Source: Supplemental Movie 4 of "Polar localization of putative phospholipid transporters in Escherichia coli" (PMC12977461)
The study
The authors look at three large envelope-spanning proteins proposed to carry phospholipids to the outer membrane (YhdP, TamB, YdbH), and at DedD, a single-pass inner membrane, cell wall-binding protein linked to cell division. They use protein purification and fluorescence microscopy of tagged proteins in live bacteria.

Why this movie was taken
It follows DedD over time, alongside similar movies of the three putative transporters. E. coli MG1655 (otherwise wild type) makes DedD with sfGFP fused to its N-terminus, from a low-expression plasmid (pET23/42). Cells lie on an LB agarose pad under a confocal microscope with a 100x objective. Left panel: sfGFP fluorescence (green), showing where DedD is. Right panel: unlabelled in the file, apparently the transmitted-light view of the same field. One image every 2 min over 110 min, played at 4 frames per second; the time-lapse method includes correction for bleaching. No scale bar or clock is visible in the frames examined.

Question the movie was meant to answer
Where in the cell is DedD, and does its distribution change as cells grow and divide?

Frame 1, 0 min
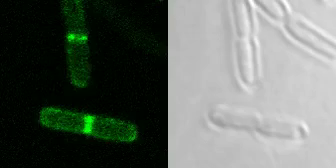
These *Escherichia coli* cells are dividing, and DedD has gathered where they are pinching in two. Each cell has an inner membrane, a thin peptidoglycan wall and an outer membrane, and during division all three must fold inward together. From other work, FtsZ and its partners direct septal wall synthesis while amidases split the new wall, leaving glycan strands stripped of their peptides. DedD crosses the inner membrane once, and its periplasmic SPOR domain is thought to bind those strands. Without that domain its placement weakens but is not lost, because its transmembrane region also recruits it to the division site (PMC7642682). Its N-terminal sfGFP sits in the cytoplasm. The movie asks whether this placement follows the division cycle.

Both clearly labelled cells concentrate DedD in a narrow transverse band that coincides with a shallow notch in transmitted light, so constriction has begun. A weaker pool outlines the rest of the envelope, as expected for membrane protein not held at the septum. In the upper cell the band is strongest at its two edges, suggesting a ring cut by the optical section. The lower cell's bar is brighter and more continuous, but its envelope is brighter too, so that cell probably just makes more of the fusion or lies better in focus; its septum need not be further along. The neighbouring cells have almost no signal, probably reflecting uneven plasmid expression.

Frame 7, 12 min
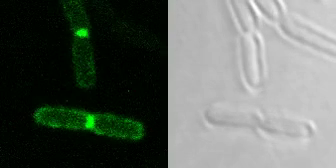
Both labelled cells are constricting, and DedD travels inward with the closing septum. In the upper cell the two edge spots draw together, fill in by about 4 min and shrink to a compact focus by 12 min, when the band has lost about a third of its width. The lower cell's bar shortens by about a quarter while its notch deepens, so DedD stays with the inward-moving membrane and septal wall rather than remaining at the original cell width. This fits a ring losing diameter until the optical section no longer resolves its gap. The focus looks denser mainly because DedD is packed into a smaller ring: its summed brightness rises by roughly a quarter by 4 min but is back near its starting level by 12 min, so the movie gives no sign of sustained further recruitment, although the brightest part saturates.

The lower cell lengthens by roughly a tenth, so its side walls keep growing while the septum forms. The upper cell bends at its septum, probably because its narrowing waist is more flexible. Neither cell has visibly separated.

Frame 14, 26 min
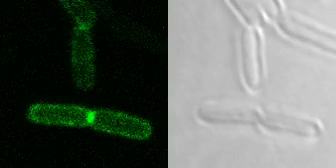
The upper cell finishes with its septum and releases DedD, while the lower cell is still constricting. The upper focus shrinks to a small spot by 16 min, is still distinct at 20 min, and by 22 min only a faint line remains where the two halves meet. Bleaching or a general loss of focus is unlikely, since those halves keep their envelope signal and the lower septum stays bright. More likely, the division enzymes disassemble and the last denuded glycans are cleared (in other work lytic transglycosylases and the hydrolase DigH degrade them, PMC12288456), so neither DedD's membrane partners nor its SPOR targets hold it there and it diffuses back into the surrounding membrane. The halves bend further at the junction, consistent with separating daughters whose new poles still touch, though complete separation is not resolved.

The lower cell's DedD bar shortens only modestly and still spans about half the cell's width, while the cell lengthens by roughly another tenth. Its septum is therefore closing more slowly than the upper cell's.

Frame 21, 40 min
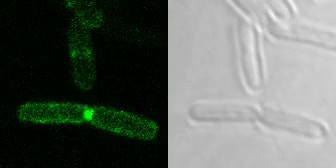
One new daughter of the upper cell starts its next division cycle by gathering DedD at its own middle. After losing the old septal focus, this daughter showed only an even envelope signal. By 36 min a spot appears on one side at about mid-length, and by 38 min there is a matching spot on the opposite side, the pattern expected of a ring cut by the optical section. No notch is visible there yet, so DedD arrives before obvious constriction. That does not prove septal wall synthesis and amidase trimming have begun: in other work DedD's SPOR domain also forms rings without constriction, perhaps by recognising wall structures present before septation, and its transmembrane region helps recruit it (PMC7642682). The released DedD may be reused, but new synthesis could also supply the ring. From about 32 min the sister's end shifts sideways past this daughter's old pole, strengthening the case for separation.

The lower cell's septum advances only slowly. DedD's bar becomes a rounded spot that shortens little and regains brightness to about 36 min, perhaps through renewed recruitment, a focus change, or both. The two halves bend further, and the whole cell lengthens by slightly more than a tenth. DedD has not yet been released there.

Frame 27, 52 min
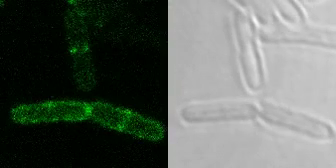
The lower cell is now finishing its septum and handing DedD on to the next division site. Its septal focus shrinks and dims, mostly between 42 and 48 min, leaving a weak short line at the junction by 52 min. Bleaching alone does not explain this, because the envelope signal persists and DedD is accumulating elsewhere. As in the upper cell, the septal anchors are probably being lost, though part of the remaining line may simply be two new pole membranes lying together.

The right-hand daughter begins gathering DedD at its middle while the old septum is still loaded: a weak patch sits on one side near mid-length from about 40 min, fades at 48 min, strengthens by 50 min, and at 52 min gains a counterpart opposite it, forming a faint, uneven band. The next division site is thus marked before the old one is cleared. The left-hand daughter shows no convincing ring.

The upper daughter's paired spots sharpen but barely approach each other, so its ring is maturing with little constriction. Its sister, at the edge of the view, also has a spot on one flank from about 38-46 min, perhaps the start of its own ring. The lower pair lengthens by slightly more than a tenth, its halves still touching.

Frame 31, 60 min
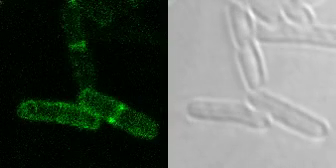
The lower daughters are now separate cells, confirming that their shared septum has been split. After 54 min their joined ends become offset, and by 60 min each daughter has its own blunt pole and they overlap side by side. Continued elongation probably buckled the pair once amidases had cut the wall between them. DedD leaves no bright spot on either new pole, and the line where they touch fades to about envelope brightness, supporting the idea that much of the late junction signal was two membranes lying together.

The right-hand daughter's uneven patches sharpen into two opposite spots joined by a fainter band, a ring viewed in section, with no clear notch yet. The left-hand daughter has only a weak, intermittent patch on one side near mid-length, not a convincing ring, so the siblings are out of step.

In the upper daughter, DedD fills in to a more continuous band, and a notch becomes clear there by about 56-58 min. Visible constriction thus follows DedD's arrival by roughly 20 min. DedD may be marking a site still being prepared for septation, or wall remodelling may have begun below the resolution of transmitted light; this movie cannot separate the two.

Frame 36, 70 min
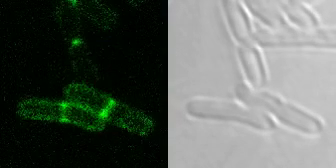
Both lower daughters are now committed to another division, each at a different stage. The left-hand daughter, which previously lacked a ring, gathers DedD at its middle: a spot on one side at 62-64 min gains a partner opposite by 66-68 min, with no clear notch. One-sided first appearance, also seen in the other daughters, may reflect patchy assembly or a tilted ring. This sibling trails its sister by about 15 min.

In the right-hand daughter, DedD fills in between its paired spots to form a strong, slightly shorter bar, and a shallow notch appears on its free side, so constriction is probably starting. The sister's touching pole may add some brightness at the bar's inner end.

The upper daughter's full-width band shrinks to a compact focus, repeating the inward travel seen in its mother. Its envelope signal fades meanwhile, perhaps through defocus or bleaching, but DedD remains concentrated at the closing septum.

Continued elongation slides the lower siblings farther past each other.

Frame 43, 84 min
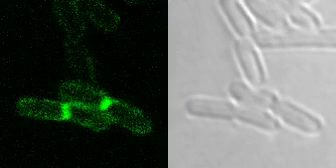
The upper daughter completes the cycle it began at about 36 min, while both lower daughters are now constricting. Its septal focus holds until 72 min, weakens sharply by 74-76 min and is gone by 80 min, so DedD stayed there for roughly 40 min. Faint envelope signal is visible in both halves as the focus disappears, favouring release over bleaching or defocus, probably because the denuded glycans have been used up. Physical separation remains unresolved.

In the right-hand lower daughter, DedD's bar shortens to a compact, brighter block as the waist deepens, which fits packing into a smaller ring, perhaps with further recruitment. The block stays bright as its inner end draws back from the sister's pole, so that pole added little.

The left-hand daughter's paired spots strengthen and merge by 76-80 min, and notches are clear by 80 min, again about 15-20 min after DedD arrived. The siblings remain out of step, suggesting that each cell times its own division.

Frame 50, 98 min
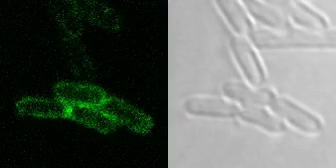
Both lower daughters finish closing their septa and begin handing DedD back to the envelope, the right-hand one first. Its septal focus stays bright to 86 min, shrinks through 88-92 min and drops by 94 min to a small streak little brighter than the lines where neighbouring envelopes touch. That is about 42 min after its paired spots formed, close to the roughly 36-40 min seen in the upper daughter.

In the left-hand daughter, DedD's bar contracts to a compact spot by 94 min, then shrinks and dims by 98 min, so release is under way but incomplete. It formed paired spots about 15 min after its sister yet now trails by only 5-8 min, so it is passing through septation somewhat faster.

The envelope remains labelled in both cells, arguing against bleaching and fitting loss of DedD's septal anchors, denuded glycans probably among them. The remaining lines between cells lie where neighbouring envelopes touch, so they probably reflect doubled membranes. None of the new halves shows a convincing next ring, and physical separation is unresolved.

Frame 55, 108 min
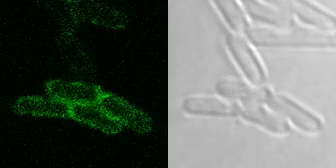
The left-hand lower daughter completes the handover begun in the last interval, so all four labelled halves now carry DedD without a strong septal focus. Its spot dims steadily, is still distinct at 100 min and by 102 min has dispersed into a weak line where the two new halves meet. Both halves keep their envelope signal, which again favours release, with doubled membranes probably accounting for the line. Timed from paired spots to loss of the focus, DedD stayed about 36 min here, similar to the upper daughter (about 36-40 min) and a little shorter than the sister (about 42 min). The earliest one-sided patches are less uniform: the sister's preceded its paired spots by about 12 min.

In the right-hand pair, the junction brightens briefly at 106 min but not lastingly, so it is not evidence of renewed recruitment. Continued elongation pushes the pair's upper half farther along its neighbour. None of the four halves has a convincing new midcell ring yet; they are probably between release and the next assembly, although physical separation remains unresolved.

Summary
*E. coli* divides by folding inner membrane, peptidoglycan and outer membrane inward together. DedD, whose SPOR domain is thought to bind denuded glycans and whose transmembrane region also helps recruit it (PMC7642682), follows this cycle by moving between the whole envelope and the septum. At 0 min two constricting cells hold DedD in midcell bands. The bands shrink inward with the septum, and DedD leaves the upper septum by 22 min and most of the lower, slower-closing one by 52 min. The lower daughters slide apart by 60 min, with no bright DedD left on their new poles.

Three daughters then repeat the cycle. One-sided patches appear first (about 36 min in the upper, 40 min in the right-hand and 62 min in the left-hand daughter), then paired edge spots, probably sectioned rings (38, 52 and 66 min). Notches follow, the rings close to compact foci, and DedD disperses at about 74-80, 92-98 and 98-102 min. Septal anchors that appear and are then lost, denuded glycans probably among them, could drive recruitment and release, but the movie reports neither. By 108 min the labelled cells show envelope signal without strong septal foci.

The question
DedD lies throughout the envelope and concentrates at midcell during division, and its distribution clearly changes with the cycle. Frames at 36-38 and 62-68 min show arrival, those at 4-12 and 70-84 min inward contraction, and those at 20-22, 74-80 and 98-102 min dispersal. Persistent envelope signal during dispersal argues against bleaching alone. In two companion movies of the putative transporters, by contrast, signal caps the cell poles, reaches the division site mainly after a notch is visible and remains on the new poles; DedD arrives earlier and leaves.

The movie answers the localisation question clearly for this fusion, but only for five septa, three of them followed from arrival to release. It does not show what recruits DedD, whether the plasmid-made fusion behaves exactly like native DedD, or how DedD relates to the transporters.

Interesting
1. DedD gathers about 15-20 min before a visible notch, and nearer 30 min in the right-hand daughter if its first weak patch counts. In other work FtsN, another SPOR protein, arrives at about the onset of constriction (PMC9426451), while DedD's SPOR domain can form rings without constriction (PMC7642682), so DedD may mark a pre-septal stage. I am fairly sure of the order, less of the lag, because shallow notches are hard to see. Co-imaging FtsZ, FtsN and a fluorescent D-amino acid, with SPOR-domain and transmembrane mutants, would test this.

2. The right-hand lower daughter starts marking its next site at about 40 min, while the old septal focus is still bright, whereas the upper daughter shows a gap of about 14 min. Old septum clearance therefore need not gate new assembly. My confidence is moderate, since the first patch is weak and only one cell shows the overlap. Photoconverting septal DedD would show whether it is reused; amidase mutants would test whether delayed clearance delays the next ring.

3. Lower siblings form paired DedD spots about 15 min apart, yet all three stays from paired spots to release last roughly 35-42 min. Start time may vary more than septation time. This is tentative with three cycles, and the slow lower mother septum, which held DedD for more than 40 min after constriction had begun, suggests exceptions; single-cell tracking in a mother machine, with cell length measured, would test it.

